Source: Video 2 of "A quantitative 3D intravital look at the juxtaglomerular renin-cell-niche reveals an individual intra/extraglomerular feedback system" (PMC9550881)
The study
The authors use intravital two-photon microscopy through an abdominal imaging window in anaesthetised mice to follow renin cells, which sit in the juxtaglomerular apparatus beside each glomerulus, in healthy glomeruli and in glomeruli injured locally with a laser.

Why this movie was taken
It is the representative injured glomerulus; a separate movie shows a healthy one. The mouse is a female mRen-rtTAm2/LC-1/tdT reporter in which renin cells were pulse-labelled with tdTomato before imaging (21 days of doxycycline and enalapril, then 7 days of washout). After a baseline image, a focused laser injured a small area inside the glomerulus, distant from the juxtaglomerular apparatus. Single panel: a 3D surface rendering (Imaris) of z-stacks, not raw fluorescence. Red: tdTomato-labelled renin cells. Green: autofluorescent laser-injured area. Transparent white: glomerular border. The printed clock runs from 0 h to 90 h; imaging was in sessions of about 3 h with at least 12 h between them, so time steps are probably uneven. Scale bar 15 µm.

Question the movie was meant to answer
What, if anything, do the labelled renin cells do over the days after an injury inside their glomerulus?

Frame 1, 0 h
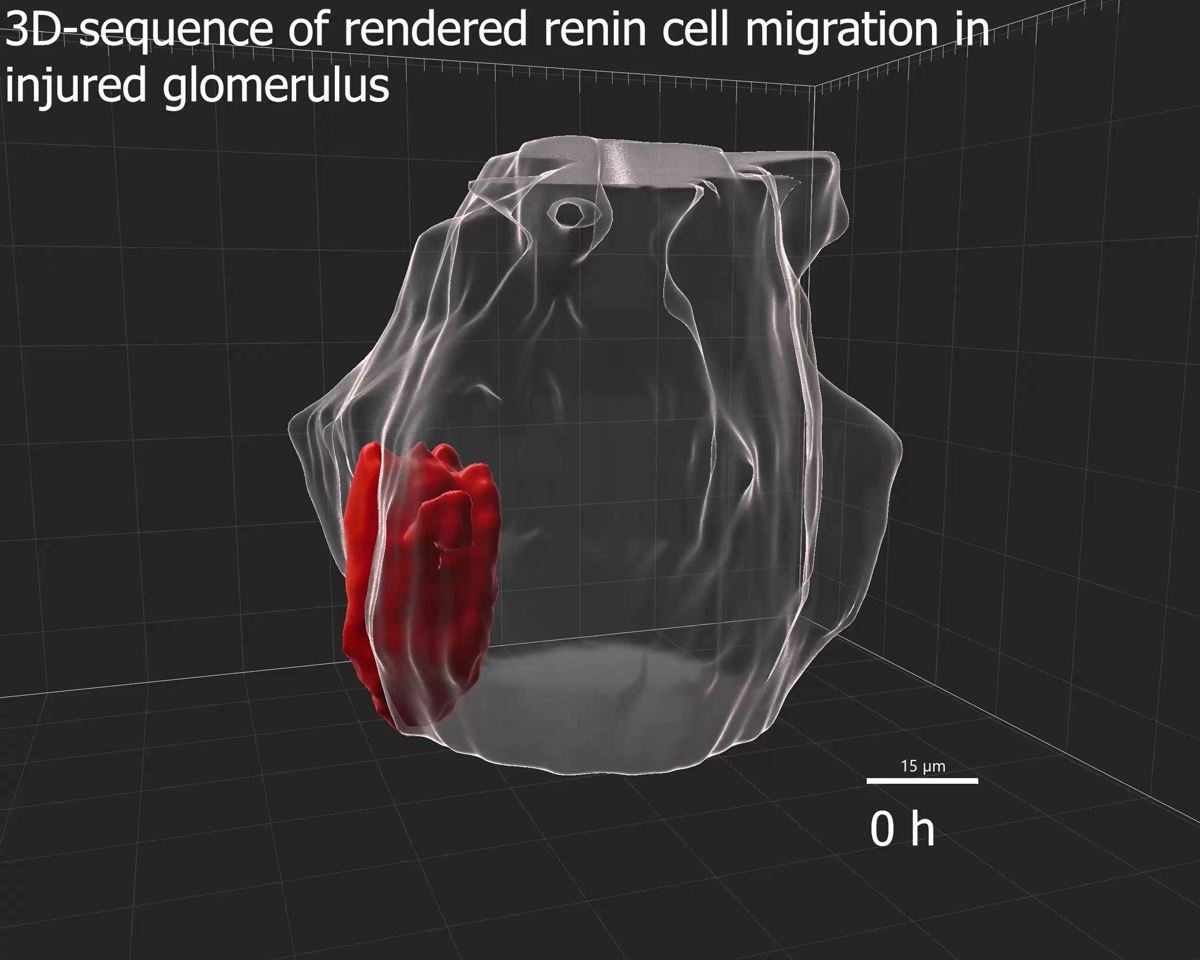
The glomerulus is a filtering tuft of capillaries, held together by mesangial cells and covered by podocytes. At its vascular pole, renin cells sit in the wall of the afferent arteriole as part of the juxtaglomerular apparatus. There they release renin when perfusion pressure falls, when sympathetic nerves fire or when the macula densa senses low salt, and so help set blood pressure and filtration. Other work suggests that these cells, which are related to smooth muscle and mesangium, can also replace lost glomerular cells. The experiment tests this by injuring a small part of the tuft away from the renin cells and following them for days.

At 0 h the system appears to be at baseline: no autofluorescent lesion is rendered, and the tdTomato-labelled cells form one compact cluster at one flank of the glomerulus, overlapping its border, with no separate labelled body elsewhere in the tuft. This flank is presumably the vascular pole. Enalapril, which recruits renin cells, probably enlarged the labelled population. Because the label was set before imaging, it should persist even if a cell stops making renin, so it reports origin rather than current secretion. The surface rendering merges neighbours, so individual cells cannot be counted.

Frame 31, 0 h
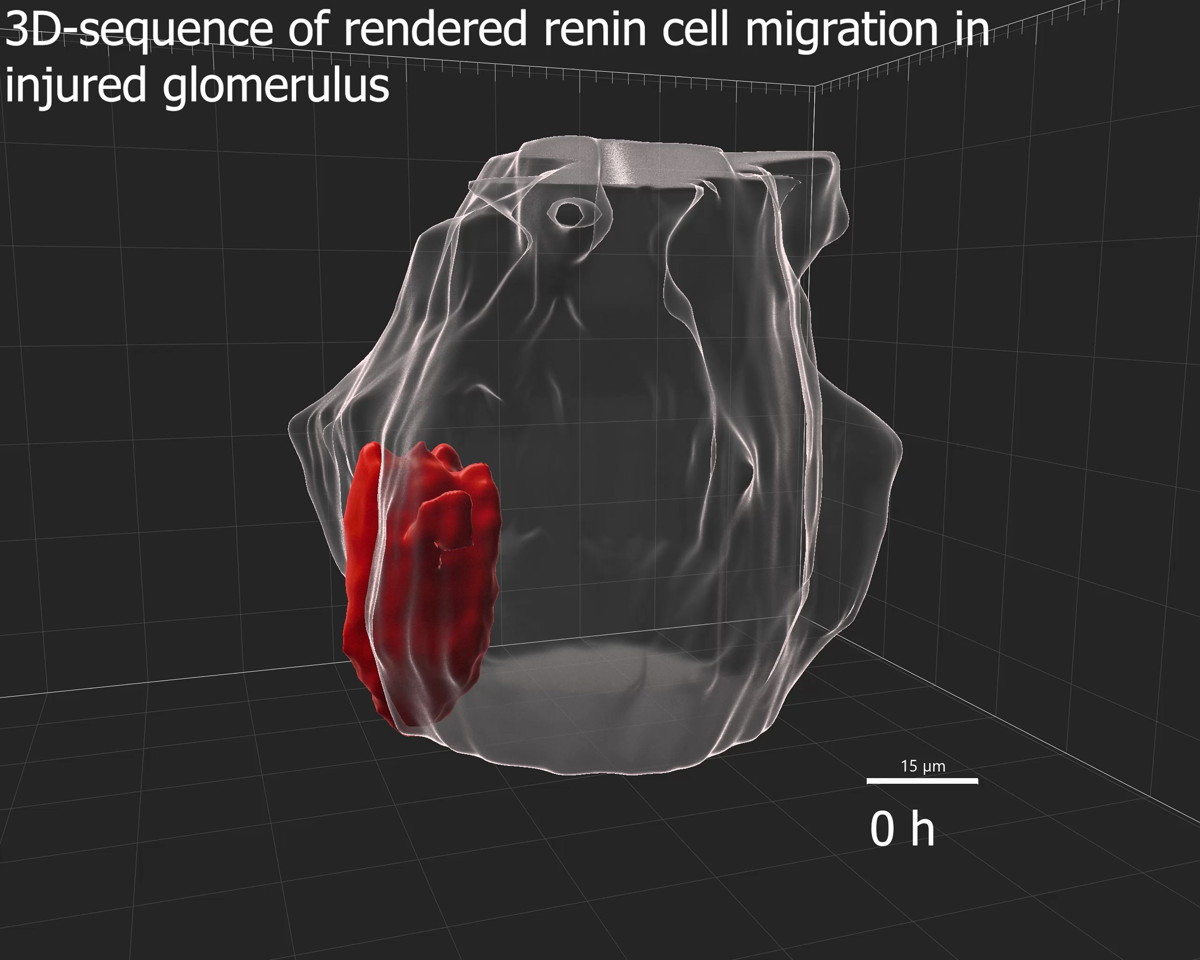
The renin cells have not changed: the clock still reads 0 h, and the tdTomato-labelled cluster keeps the same outline and the same place against the glomerular border, with no lesion rendered. This is the baseline volume held on screen, so no biological time has passed, and the stillness cannot be taken as evidence that the cells are stationary in life. What it does give is the reference for everything later: labelled cells confined to one flank and the rest of the tuft free of label. Because the pulse label was set beforehand, a labelled body appearing deeper in the tuft would most simply be a renin-lineage cell that moved there or the progeny of one, although leaky reporter expression or a changed rendering threshold would have to be excluded.

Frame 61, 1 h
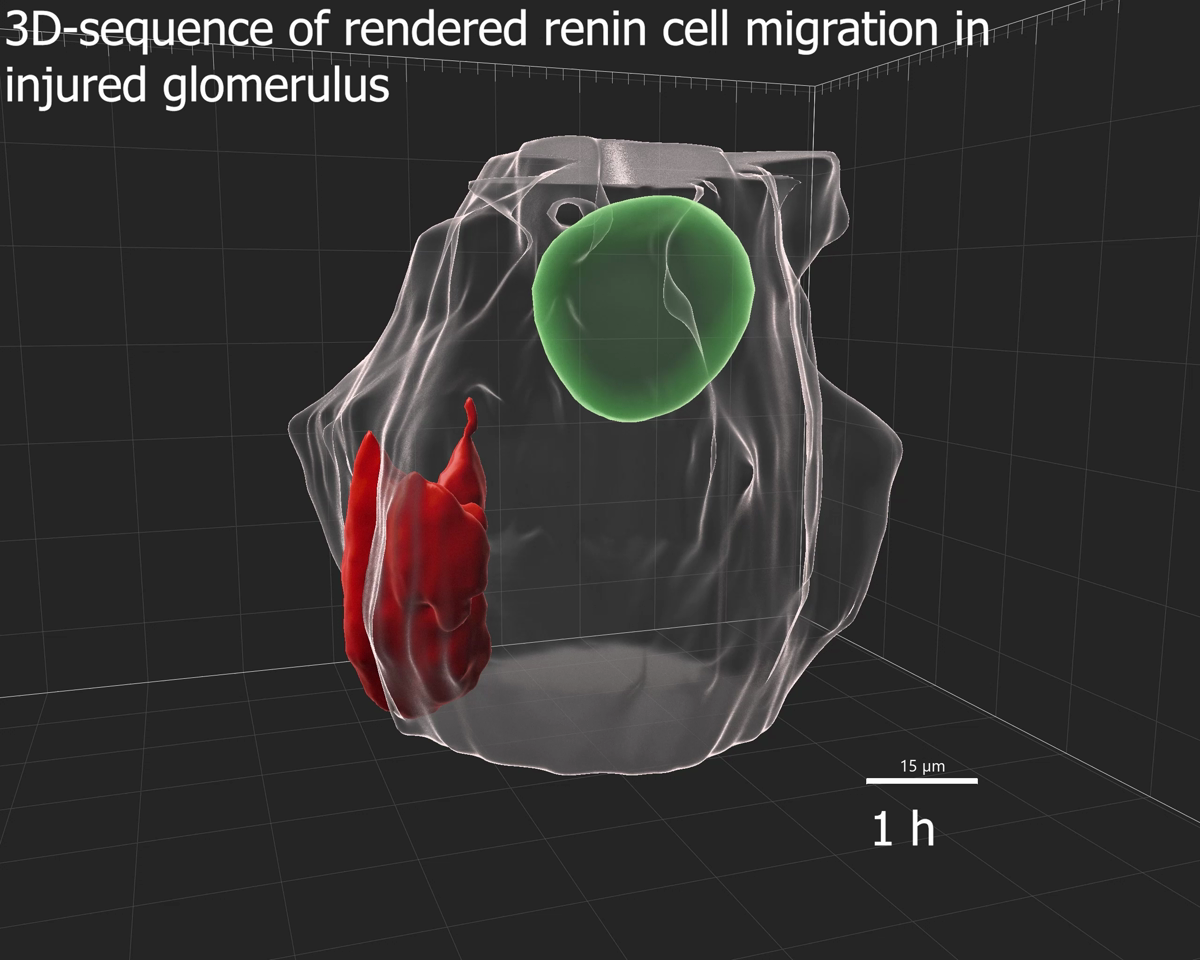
The tuft now carries its injury, and the renin cells have changed shape within the first hour. The laser lesion, rendered from its autofluorescence, is about 30 µm across and lies well away from the labelled cluster. It probably contains coagulated capillary, mesangial and podocyte material. The tdTomato-labelled cells still sit at their flank, but their blunt upper edge has separated into tapered lobes, and one sends a thin process about 6 µm past the baseline edge, into the tuft on the lesion's side.

An hour is too short for division to explain this, but enough for actin-driven protrusion. Injury need not be the cause: in this study's healthy glomerulus the edge of the labelled cluster shifts by up to about 7 µm between volumes a quarter of an hour apart. A signal from damaged tissue, such as released ATP or growth factors, is therefore a guess beside spontaneous reshaping and a different surface threshold between volumes. No cell body has left the cluster, so this is extension and not yet migration.

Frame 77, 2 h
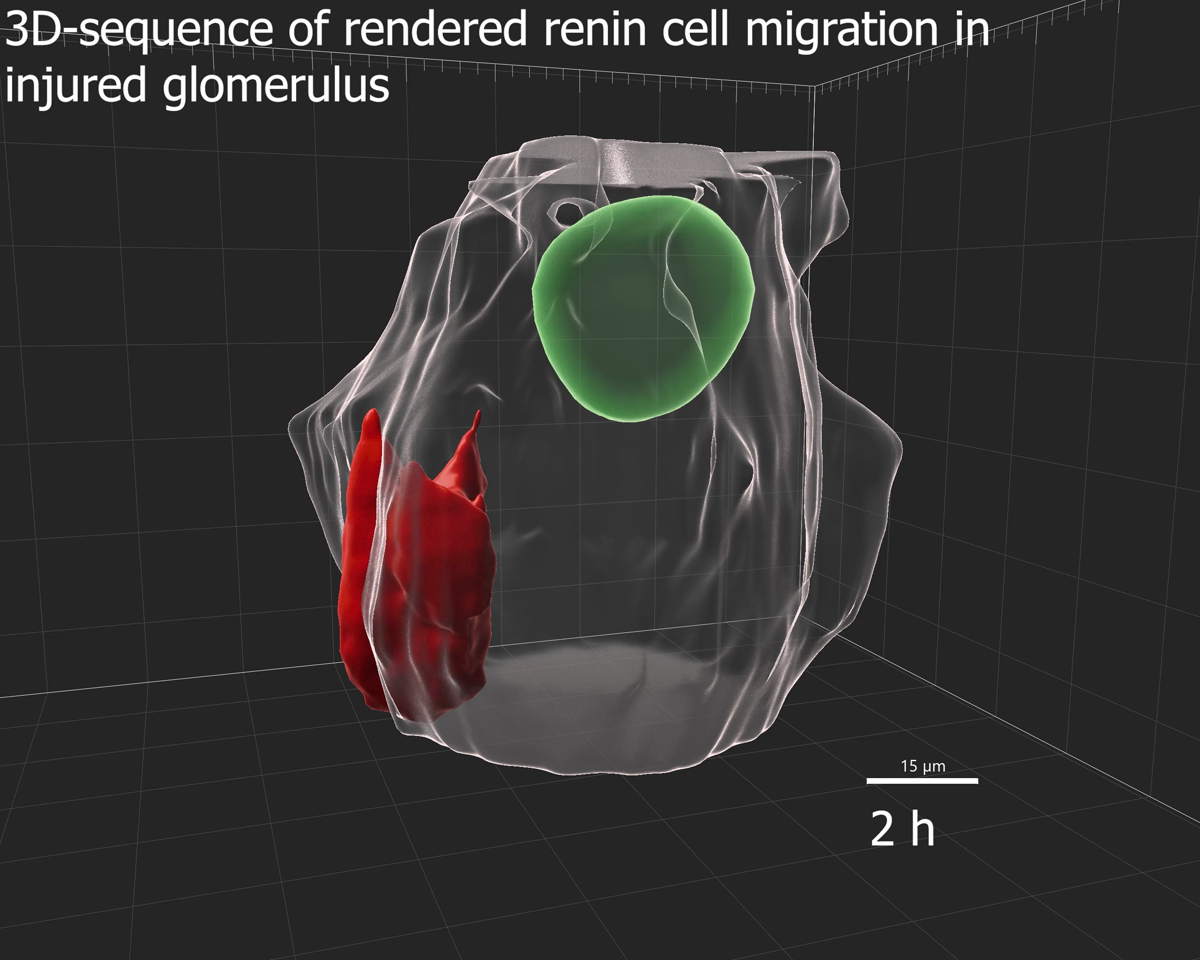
The renin cells are still remodelling in place: an hour later no labelled cell body has left the juxtaglomerular cluster, and its tapered lobes persist. The inner process, on the lesion's side, has become thinner and about 1-2 µm shorter, while the lobe at the outer flank has lengthened by roughly 3 µm. This opposite behaviour would fit cells that extend and withdraw actin-based protrusions as they probe their surroundings, probably before any adhesion strong enough to pull a cell body forward. It weakens the idea of steady, directed growth toward the injury. The front of the cluster also looks smoother, perhaps because neighbouring cells have shifted against each other.

These shifts are small enough for surface thresholding to contribute, especially at the thin tips. The lesion and glomerular border keep exactly the same outline, so they are probably fixed reference surfaces and cannot show whether the tuft swelled or the wound changed.

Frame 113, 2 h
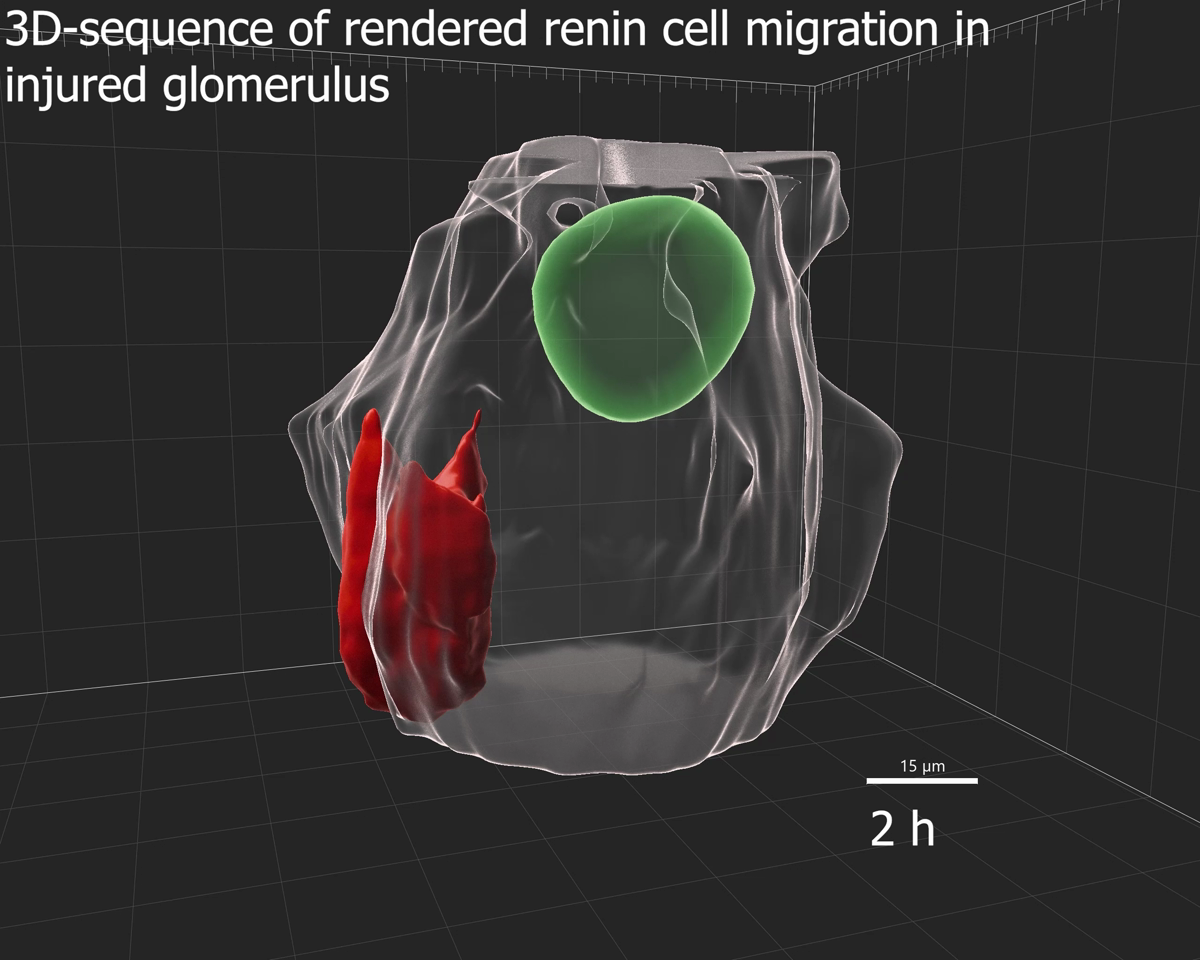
The renin cells show no new behaviour: the clock still reads 2 h, and the tdTomato-labelled cluster keeps the same lobes and the same thin inner process. This is one volume held on screen, so the stillness does not mean that the protrusions have stabilised.

Two hours after baseline, then, the renin-lineage cells have altered their shape but remain one connected group at their flank. The tip of the inner process still lies roughly 12 µm short of the lesion in this projection, and the true gap in depth could be larger, so no labelled cell is seen touching the damaged tissue. If these cells take part in repair, their bodies have yet to enter the tuft. That would probably require them to loosen their contacts with arteriolar neighbours and gain traction on mesangial matrix, neither of which this rendering can show.

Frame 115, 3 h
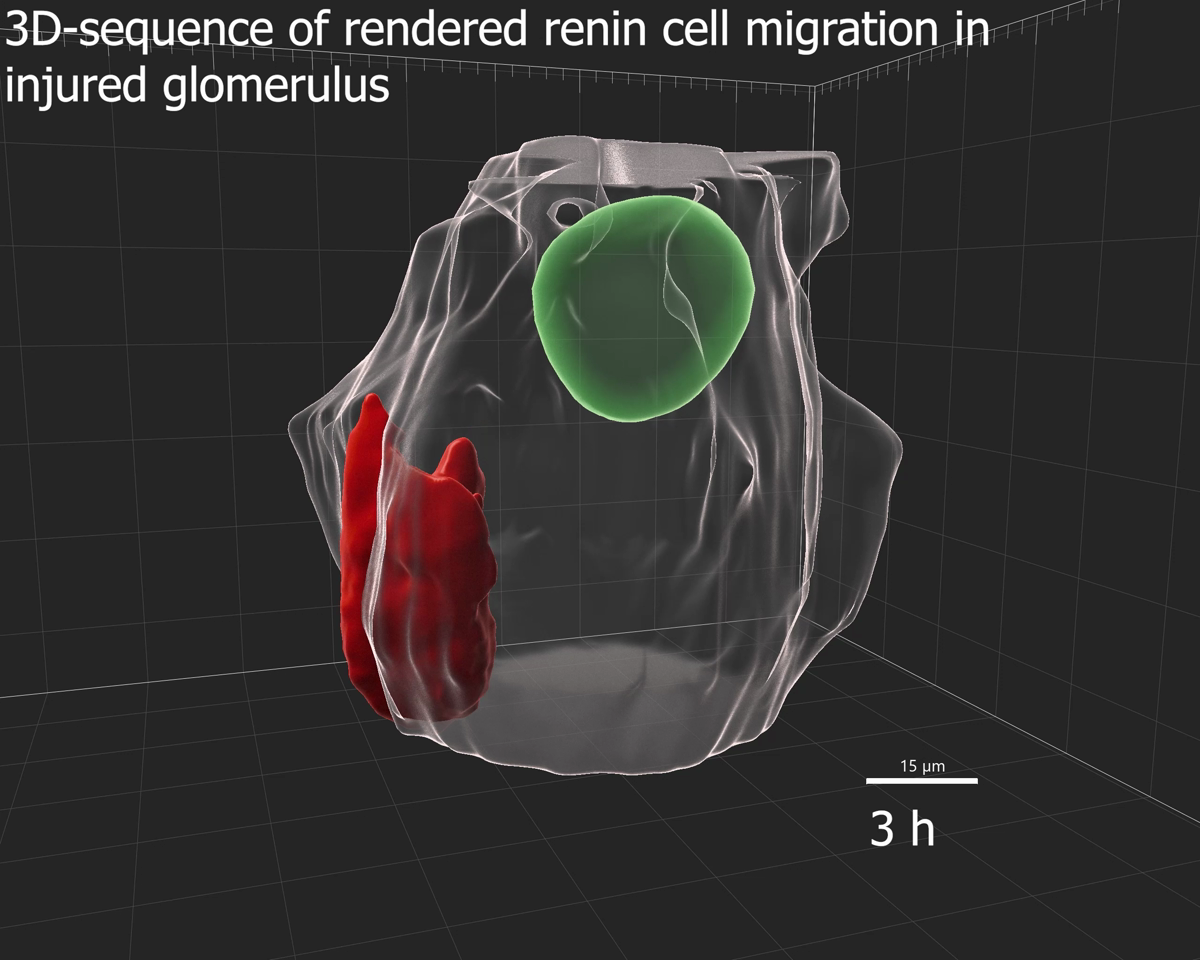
The renin cells have pulled back their furthest reach toward the injury, and no cell body has left the juxtaglomerular cluster. The thin inner process is gone, replaced by a blunt, rounded lobe whose tip is about 4 µm lower, so the gap to the lesion has widened to roughly 15 µm in this projection. Meanwhile, the outer lobe has gained about 2 µm for a second hour, hugging the glomerular border rather than heading for the lesion, and the small peak between the two has smoothed away.

Thinning and then withdrawal over two intervals fits a protrusion that failed to anchor, with actomyosin contraction probably drawing it back into its cell. A fine tip dropping below the surface threshold could look similar, but would not readily explain the broader, blunter lobe. Three hours in, these cells are reshaping dynamically, without net advance toward the damage. The inner flank is also more scalloped, perhaps from individual cells bulging.

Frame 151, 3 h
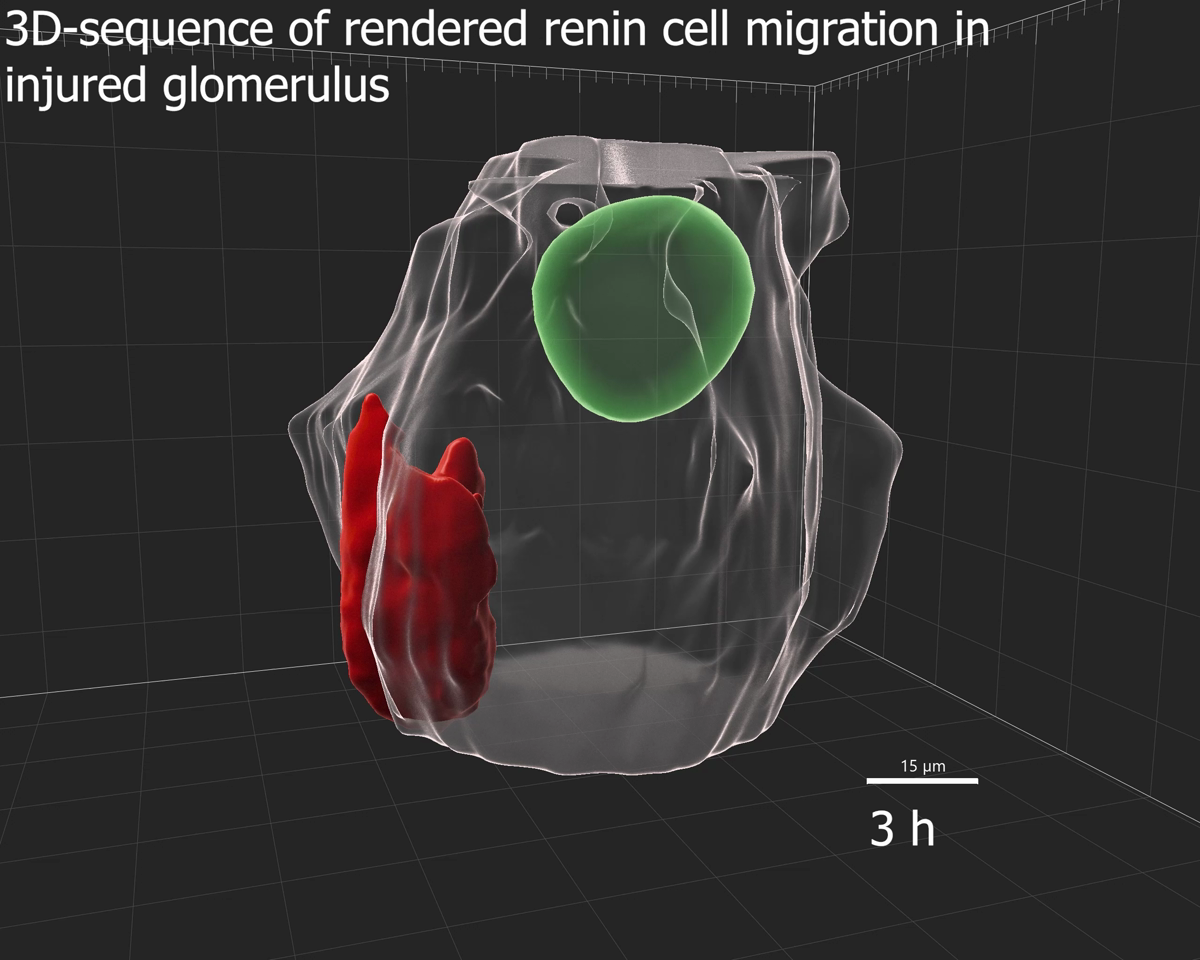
The renin cells show no further change: the clock still reads 3 h, and the tdTomato-labelled cluster keeps its long outer lobe and its blunt inner lobe. This is the same volume held on screen, so it cannot show whether the inner lobe has settled or would extend again.

Three hours is also about the length of one imaging session, so this may be the last view before a gap of 12 h or more. The first hours after injury have therefore shown renin-lineage cells changing shape at their edges while their bodies stay together at the same flank, with no label deeper in the tuft. That would suit an early phase in which cells sense damage or altered flow before any of them commit to moving. Migration, division or a change of cell identity would probably need many hours to days, so this early stillness of the cell bodies does not argue against a later role in repair.

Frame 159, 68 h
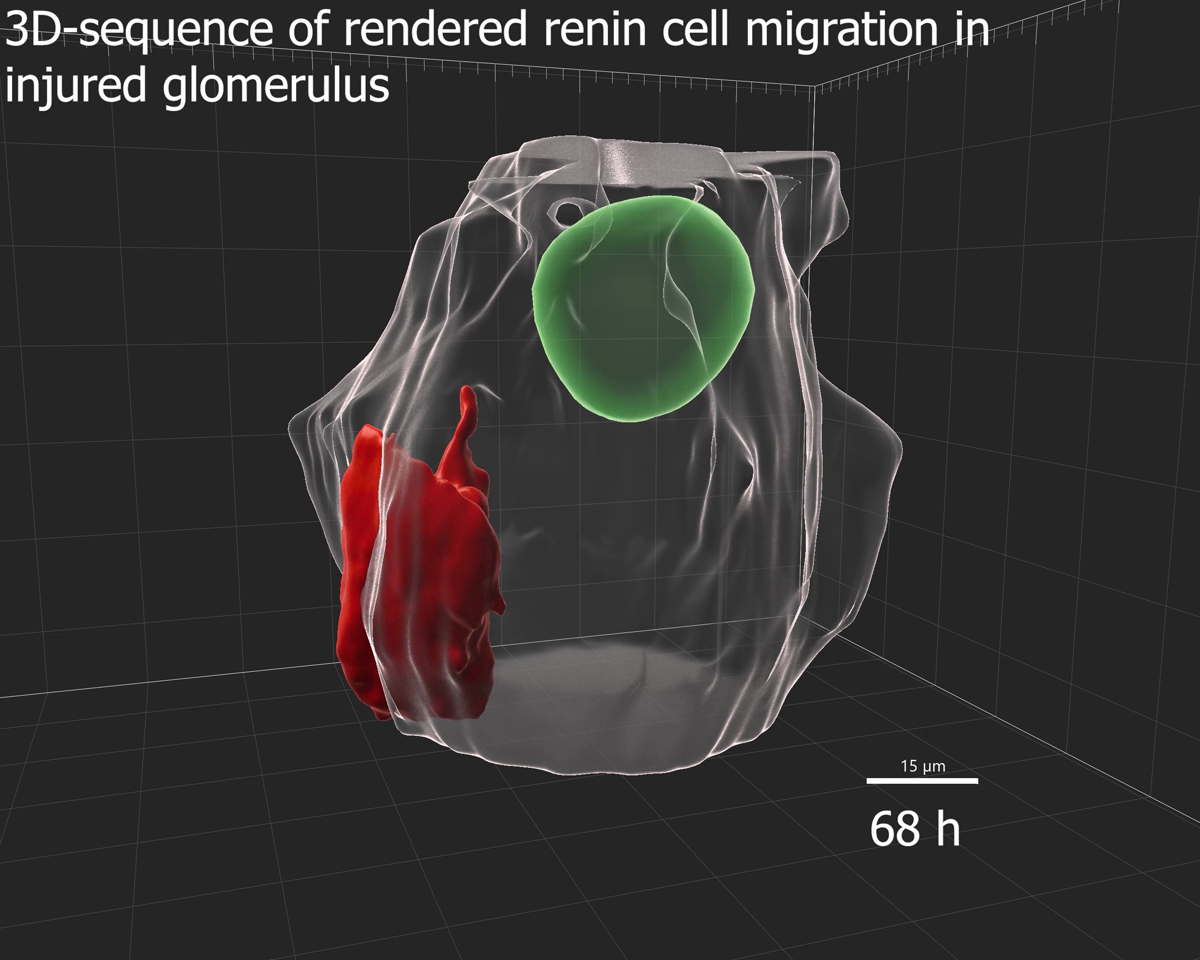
Sixty-five hours later, the renin cells are reaching into the tuft again, and their outline has become lopsided. The inner lobe, blunt at 3 h, is now a slender process with a narrow neck and a slightly swollen tip. It extends about 7-8 µm further than before, passing its earlier maximum and ending roughly 11 µm from the lesion in this projection. The outer lobe has shortened by about 4 µm, and a small spur has appeared on the inner flank. A sharper, shorter inner lobe flashed up just before the clock changed, too briefly to date.

The withdrawal at 3 h was therefore not the end of probing. The inner cells could be polarising along mesangial matrix or capillary walls, perhaps guided by repair signals such as PDGF. However, slender processes several micrometres long also appear on the labelled cluster of this study's healthy glomerulus, so a thin arm alone does not show a response to injury. The main cluster remains at its flank with no detached labelled body, so this is protrusion, possibly the leading edge of a migrating cell. The unobserved interval could hide repeated cycles or division.

